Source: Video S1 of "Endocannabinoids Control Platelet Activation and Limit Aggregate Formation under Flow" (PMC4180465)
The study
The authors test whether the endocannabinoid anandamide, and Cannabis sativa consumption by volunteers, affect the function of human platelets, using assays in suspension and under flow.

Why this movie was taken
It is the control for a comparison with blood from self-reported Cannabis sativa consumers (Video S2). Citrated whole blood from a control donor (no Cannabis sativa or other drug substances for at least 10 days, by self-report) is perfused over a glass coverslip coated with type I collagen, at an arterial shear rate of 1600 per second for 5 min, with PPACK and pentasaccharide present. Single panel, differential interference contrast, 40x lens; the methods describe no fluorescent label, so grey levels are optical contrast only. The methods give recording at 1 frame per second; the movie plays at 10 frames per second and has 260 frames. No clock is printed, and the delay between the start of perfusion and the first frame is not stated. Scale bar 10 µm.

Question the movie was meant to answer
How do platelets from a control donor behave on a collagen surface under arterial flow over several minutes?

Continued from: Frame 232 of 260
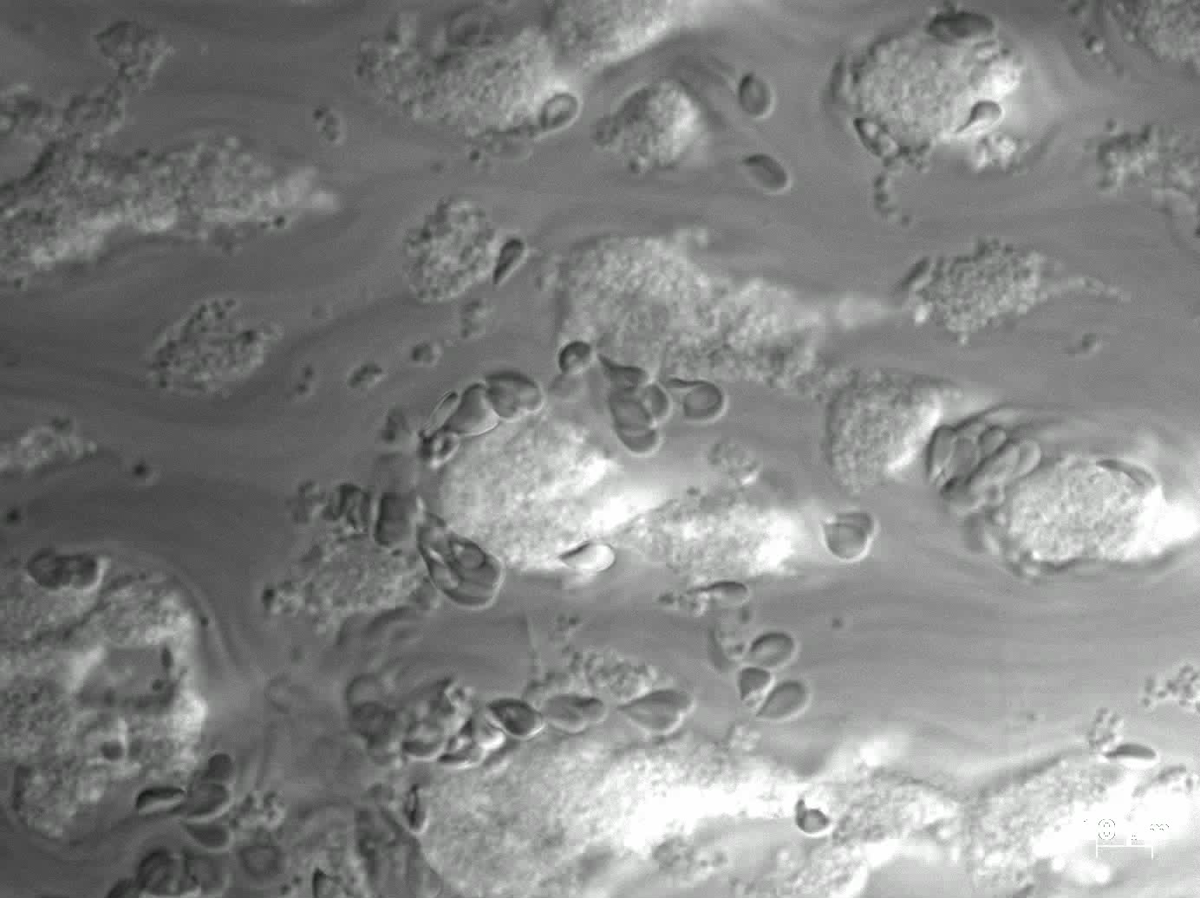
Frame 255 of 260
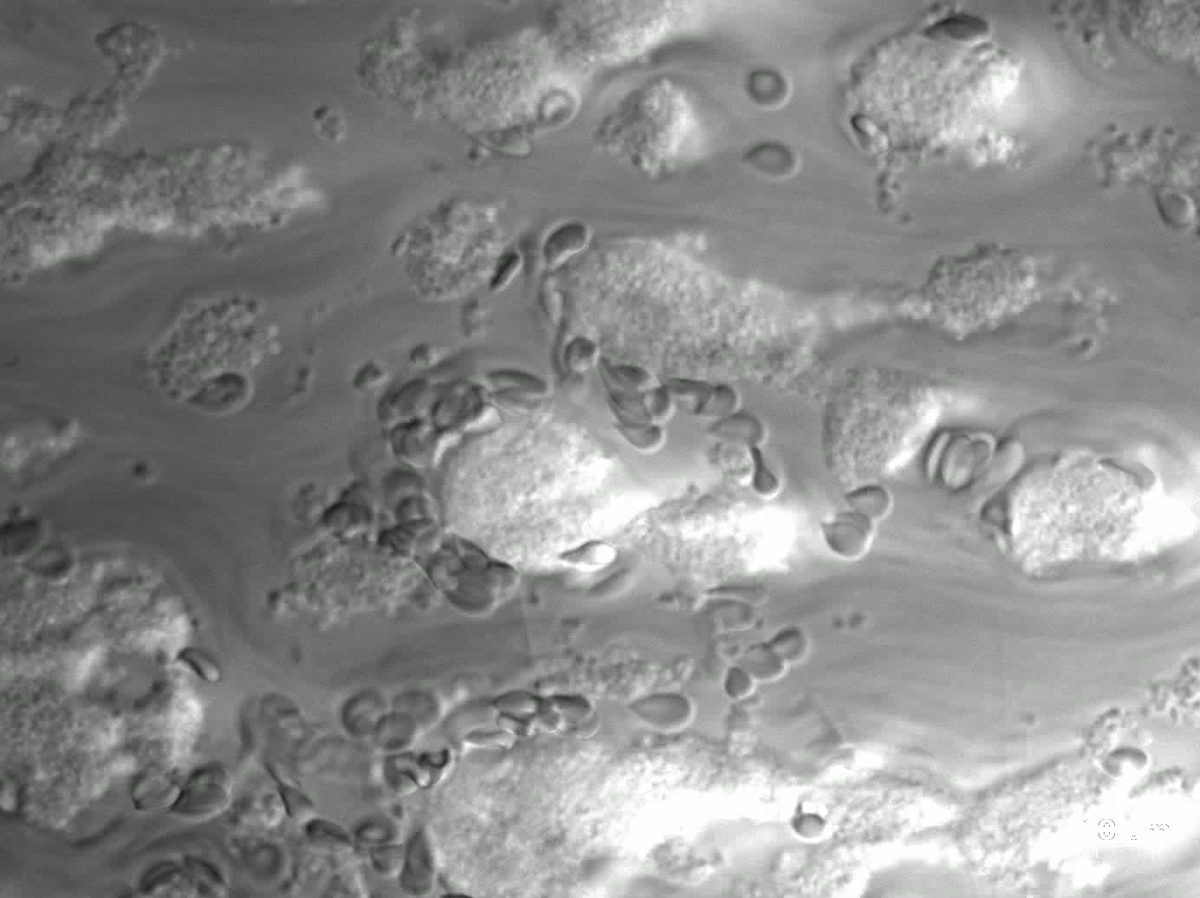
Red cells, as the larger cells most likely are, now form a nearly continuous collar upstream of the central-left thrombus and a chain along the gap above it, lengthening downstream from about frame 247. They also loosen elsewhere: the pile ahead of the large lower thrombus spreads by frame 240 and partly disperses, and the pack between the right-hand masses peaks around 236-240, then shrinks to a short stack. This again favours crowding over uniform adhesion.

One spot in the open channel holds a cell at frames 236-237, is empty from 238 to 241, and holds a cell again from 242 to 251. That suggests a local capture site; a thin line beside it could be a collagen fibre. The tethered pair at the teardrop site overlaps until frame 254, then slides apart at 255 without leaving. The lee cells also stay and turn face-on, showing dimpled centres that support red-cell identity.

Platelet thrombi change little in outline, but the blurred strand from the upper central thrombus reaches the right aggregate around frame 238 and spans the gap by 250. That aggregate is therefore no longer isolated, and its blurred tail cells may lie above the focal plane. No large aggregate detaches, so platelet bonds remain stable under flow.

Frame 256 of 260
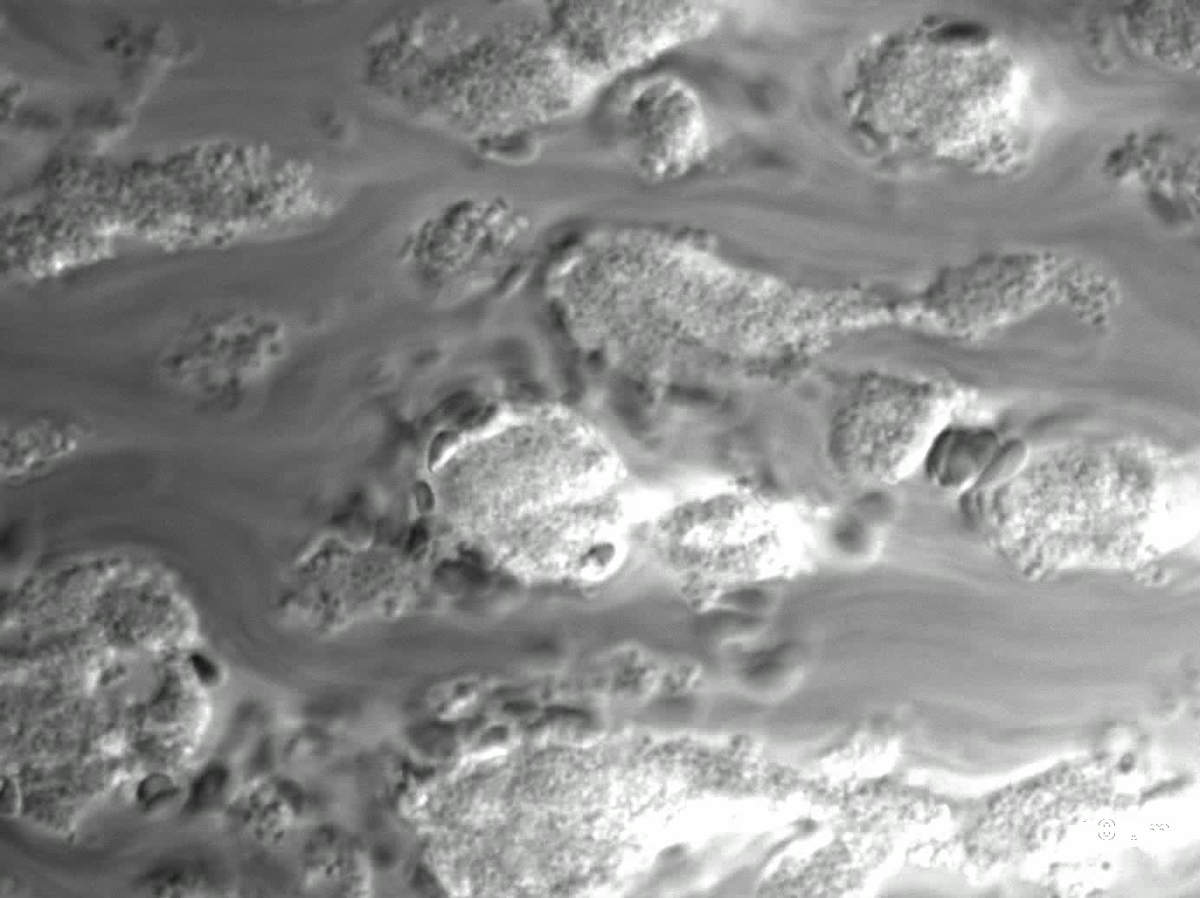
The thrombi did not suddenly remodel here. The focus moved away from the coverslip within one frame, and the new plane shows that they are tall, multilayered platelet masses. Platelets in their upper layers are now sharp, while single platelets on the collagen and many red cells blur. This gives stronger evidence for the stacking suggested earlier, although the height cannot be measured. Even some smaller clusters reach this plane, and blood streaks curve around the masses.

Most of the red-cell collar blurs, so it probably sits low, where flow near the wall is slower. The two cells at the teardrop site blur too, so their anchorage is probably near the wall. A few cells stay sharp on the upstream face of the central-left thrombus, and the short stack between the right-hand masses reaches higher.

The strand between the upper central thrombus and the right aggregate is now sharp and is made of platelets. It lies above the wall and joins the two masses, and the aggregate's tail is a continuous band of platelets instead of scattered cells. Platelets therefore bridge thrombi in the stream as well as along the collagen.

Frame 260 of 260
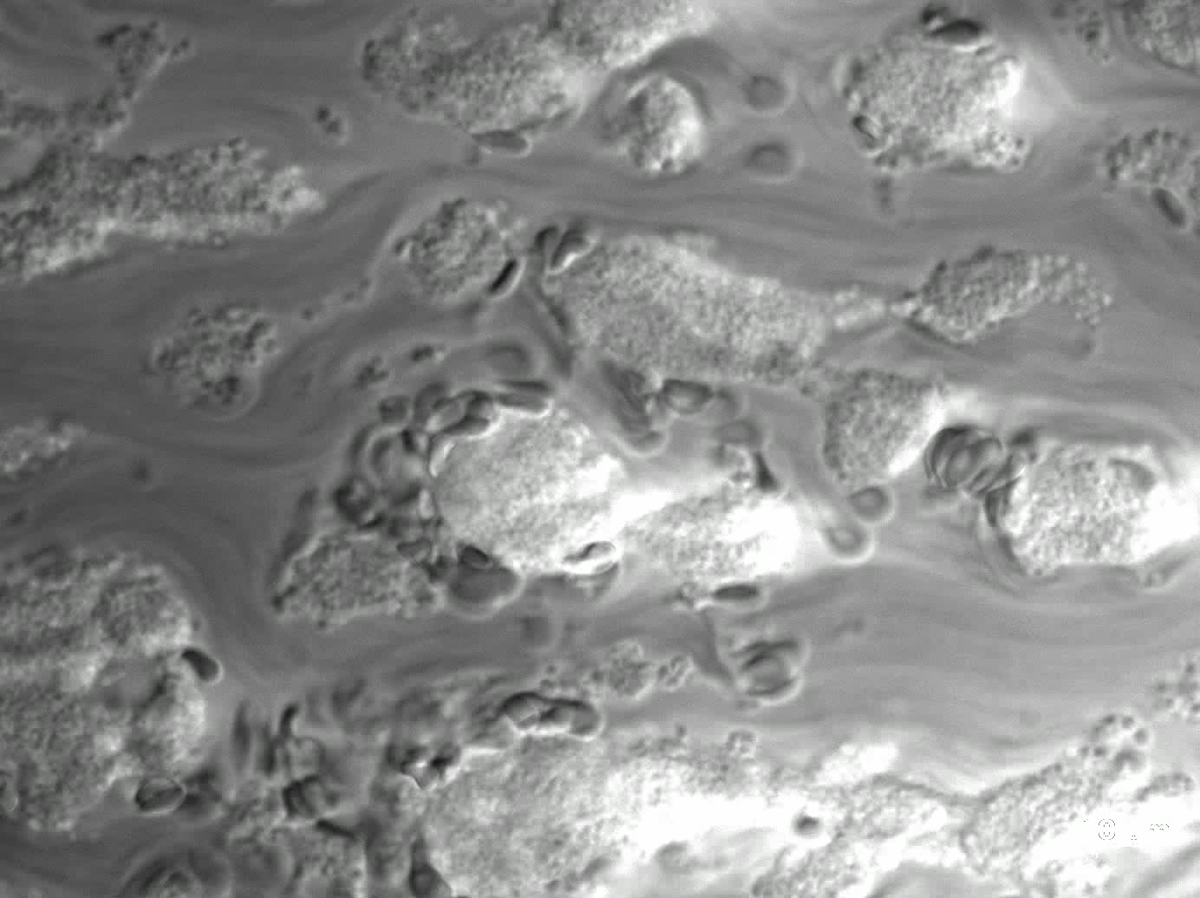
The platelet thrombi hold their shape over these last 4 s or so, while the red cells, as the larger cells most likely are, keep exchanging against them. Focus comes only part of the way back toward the coverslip from frame 257, so wall-side cells remain soft. The collar upstream of the central-left thrombus is nevertheless clearer, which supports most of it sitting low. Its cells change place and profile from frame to frame, loosening at 258 and crowding again by 260, which fits obstruction in slow flow. By contrast, the two lee cells behind the upper clusters and the two now-separated cells at the teardrop site stay in place, supporting anchorage near the wall. The raised platelet strand remains fairly sharp and still spans its gap.

Over the whole recording, this control donor's platelets recruited, layered and merged into large thrombi without visible loss of a large aggregate. Bonds through activated αIIbβ3 probably sustained this with thrombin blocked. Contraction remains unproven, and one field cannot show how consumers' blood differs.

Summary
Collagen captures platelets under arterial flow, and captured platelets recruit others. In other work, von Willebrand factor–GPIb tethering, GPVI signalling and αIIbβ3 bridging, sustained by ADP and thromboxane A2, drive these steps; no molecule is visible here. Times assume 1 frame per second from the first frame.

Small clusters were present at 0 s, on roughly a tenth of the field. By about 33 s platelets had enlarged nearly all of them, founded new ones and fused neighbours, covering about a quarter. Around 60 s bridging linked large masses, and by 100 s thick thrombi covering about a third stood between open channels. Spreading then slowed toward a plateau near 40%, a figure that includes red cells. Isolated clusters became rounder and smoother while their footprints grew or held, and a platelet strand grew above the wall until it joined two masses by about 250 s.

Larger cells, most likely red cells, lodged increasingly after about 60 s and formed crowded, changing collars by 183-255 s. A focus change at frame 256, only partly reversed afterwards, supported multilayered thrombi. No large aggregate visibly detached.

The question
Control-donor platelets adhere to collagen, recruit one another, and build large, layered, merged thrombi that persist under flow for about 4 min. Frames 1, 34, 67 and 100 show the growth; frames 166, 232 and 255 show the slower phase of holding, thickening and bridging; frame 256 supports the height. The movie answers the descriptive question clearly for this field, but only partly for control donors in general. It misses first adhesion, gives no volume or activation measure, and cannot exclude loss of single platelets. One donor and one field cannot establish a typical response. In sampled frames of Video S2, consumer blood also builds platelet aggregates but shows no comparable red-cell collars; one field each cannot tie that difference to Cannabis sativa, and replicate donors are needed.

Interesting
1. Some red cells resist flow. One teardrop-shaped cell, pointed upstream from its arrival at frame 80, apparently held to the end; a neighbour joined at 133 and left at 171 without displacing it, and another joined at 190. This could mean point tethering to platelets or collagen; I am moderately sure, though replacement while paired is possible. Label red cells with anti-glycophorin A, image faster and block candidate links such as fibrinogen or the FasL receptor pair reported between red cells and activated platelets (PMC8384252).

2. Red cells stack between the two right-hand masses (frames 166, 255, 260). The thrombi may create a sheltered pocket slow enough for rouleaux-like stacking; moderately likely, but simple jamming or a drop in overall flow would look similar. Map local velocity with tracer beads, monitor pump flow and use washed red cells without plasma proteins.

3. Loose clusters become compact with thrombin blocked, as in the upper-left-of-centre cluster, but its footprint grew by about a third between frames 100 and 116 and then held, so infilling by new platelets is enough to explain it. Contraction is possible only as a smaller part; confidence is low. Track sparsely labelled platelets in three dimensions, with and without blebbistatin.

